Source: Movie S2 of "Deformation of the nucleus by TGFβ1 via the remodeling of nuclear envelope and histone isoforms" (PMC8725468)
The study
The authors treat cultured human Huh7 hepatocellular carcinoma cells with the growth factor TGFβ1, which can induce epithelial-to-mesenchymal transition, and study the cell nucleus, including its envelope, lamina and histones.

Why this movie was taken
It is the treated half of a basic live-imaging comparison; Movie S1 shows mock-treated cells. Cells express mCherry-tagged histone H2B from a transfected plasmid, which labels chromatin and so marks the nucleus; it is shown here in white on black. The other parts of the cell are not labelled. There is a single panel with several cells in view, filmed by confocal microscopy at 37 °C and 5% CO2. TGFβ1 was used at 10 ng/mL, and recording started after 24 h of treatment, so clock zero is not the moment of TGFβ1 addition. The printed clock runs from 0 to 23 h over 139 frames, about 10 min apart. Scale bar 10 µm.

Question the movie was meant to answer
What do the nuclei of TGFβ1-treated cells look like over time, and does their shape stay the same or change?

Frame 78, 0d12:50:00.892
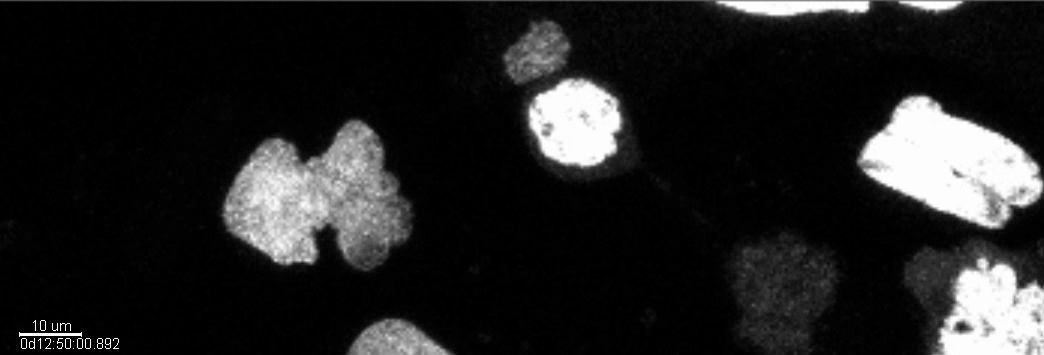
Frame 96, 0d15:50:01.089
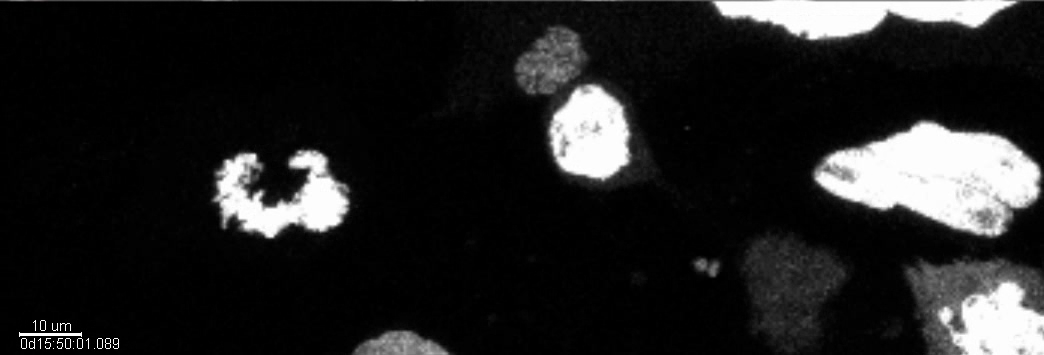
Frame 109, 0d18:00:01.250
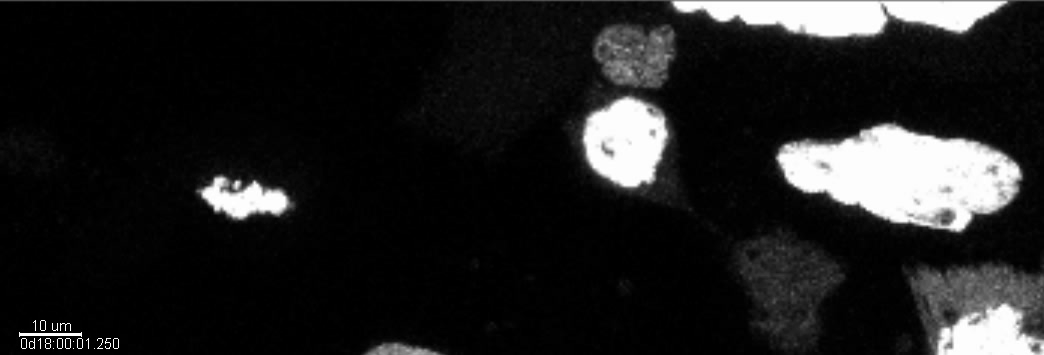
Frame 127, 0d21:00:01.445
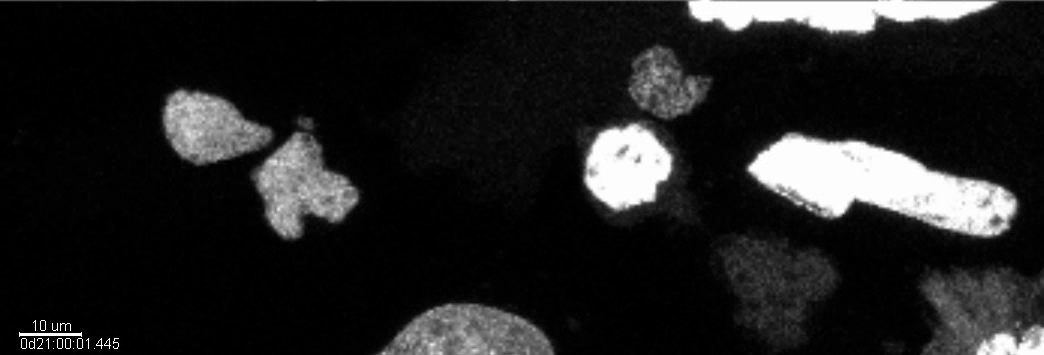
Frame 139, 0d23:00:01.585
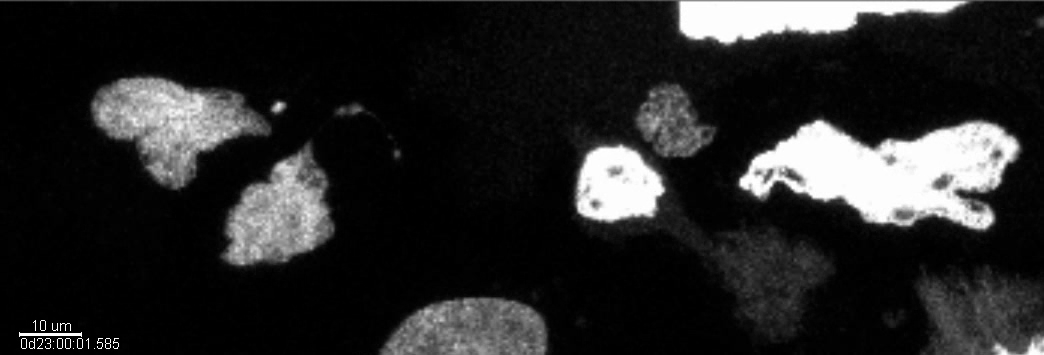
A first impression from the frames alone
Chromatin is lost at the facing tips of both daughters, and the pieces end up nearly in one line. Frames: at 21:00 the upper daughter's teardrop tip, a small H2B body and the lower daughter's tip all meet in one small region. By 22:20-23:00 the upper daughter's pointed end aims at the separate bright body, and beyond it lie the knob and the beaded thread. The lower daughter has recoiled, yet the knob and thread have hardly moved. Note 10 treated these as two separate losses and judged an anaphase bridge a poor fit because the thread points away from the sister. The alignment reopens that: the body, knob and beads could be parts of one stretched piece that spanned both daughters after a troubled metaphase. Established: chromatin bridges and lagging chromosomes can be drawn into beaded strands and leave micronuclei. Inference: the knob stays still because something anchors it, such as a midbody region, an adhesion site or a retraction fibre. Two independent herniations remain possible.

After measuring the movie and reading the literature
Two sister nuclei seem to shed chromatin separately
After the one division followed here in a TGFβ1-treated culture, each new nucleus was accompanied by its own piece of histone-labelled material, one a compact dot and the other a knob with a beaded thread, and no strand joining the sisters was seen, although two poorly focused frames leave a gap.

This rests on one division, and the decisive test is missing: the two frames after anaphase onset are out of focus or show only one daughter, so a bridge that broke there cannot be excluded. Within that limit, the pieces are real but the story joining them is not supported.

The mother cell stays condensed for about four hours, with small bodies off the metaphase plate at times, then divides near 20:00. From 20:20 to 20:50 the daughters lie 5-9 µm apart and no strand is seen at high gain. The numerical version of this test is weak, because the brightest pixels in the gap (8.7-22.4) overlap the typical brightness of the later thread.

The lower daughter then puts out a lobe. The 'small H2B body' noted at 21:00 is the tip of this lobe, not the bright body later seen beside the sister; it becomes a knob continuous with the lower nucleus. At 21:30 a bead on a fine thread is visible beyond it. From 22:10 knob and bead stay nearly still while the lower nucleus draws back, the gap growing from 1.5 to 6.6 µm. Just before, the bead itself shifts by about 3 µm, so any anchor is not rigid. A faint, interrupted link to the nucleus remains to the end. An anchored tip is an inference.

The upper daughter's bright body becomes visible at 21:50 within that nucleus's outline and is separate by 22:30. It may have budded, or may have been a micronucleus lying over the nucleus. When first seen it is about 13 µm from the knob. A straight line between them is at background, though this is a different measure from the one used for the lower daughter's links. Body, knob and bead form an arc with a 37-41° bend, not a line.

I favour two separate losses, about 70%; a shared bridge is about 12%. Whether the thread contains DNA, and whether TGFβ1 matters, is untested: none of five other movies offers a comparable completed division.

The source paper's text that I read, Figs 1 and 3 and the supplementary legends describe interphase shape change and envelope rupture, not these pieces; its Methods were not read. Chromatin buds on thin stalks with a broken lamina are already described (PMC3206950). What remains is a corrected identity of the pieces and one modest example of a known kind.

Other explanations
1. One shared piece or bridge spanning both daughters, about 12%. For: troubled metaphase, tips close at 127, 121-122 unseen, and corridor maxima (8.7-22.4) that do not numerically exclude a faint strand. Against: no strand seen in 123-126 at high gain; knob and body first appear at different times (127 v 132) and about 13 µm apart; straight line between them at background; 37-41° bend.
2. Both pieces are mis-segregated chromosomes or micronuclei, about 12%. For: off-plate bodies at 103-107 and 114. Against: the knob is continuous with the nucleus in 128-133.
3. The thread is H2B-mCherry in a retraction fibre or vesicles, without DNA. It concerns what the thread is made of, so it overlaps with every account; not excluded.
4. Debris carrying label, about 4%: loose specks occur at 95-96, but these pieces persist beside the nuclei.
5. Drift, splice or display artefact, about 2%: the nearby bright nucleus shifts by up to about 10 px between frames, partly because it changes shape, and no jump is shared with the pieces. A thread coming into focus at 130, and not forming then, remains possible.

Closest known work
Nearest opened: PMC3206950 ('stalk' passages only). Interphase nuclear budding makes micronuclei joined to the nucleus by a thin chromatin stalk, lamin B1 absent from the bud and broken at the stalk, entrapped in large blebs. Same: a small chromatin body tied to its nucleus by a thin strand. Different: cell type, blebbing, DNA and lamin stained. Left as new: only the filmed case in a fresh daughter cell whose nucleus recedes from a nearly still tip.
PMC8725468 (source, opened): TGFβ1 makes Huh7 nuclei rupture and lose lamin locally; not the shed pieces.
Abstracts only: PMC12528419, PMC12940321 (bridges under tension in cytokinesis, joining daughters); PMC12341634 (chromatin streams piercing nuclei of migrating neurons); PMC8605325 (micronuclei from mis-segregated chromosomes); PMC12042499 (EMT and chromosomal instability).

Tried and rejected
Gain of 14 to seek a bridge in 120-128: none seen, 121-122 uninformative. Corridor intensity against the visible thread: inconclusive as a number, since maxima overlap the thread's median. Least-cost path body-knob ran through bright nuclei and was replaced by a straight line, so it is not a like-for-like comparison. Backtracking the bright body before 132 gave inconsistent texture or edges. Frame changes, reference nucleus, loose specks checked. Searches on TGFβ/EMT mitotic defects, bridges and retained fragments.

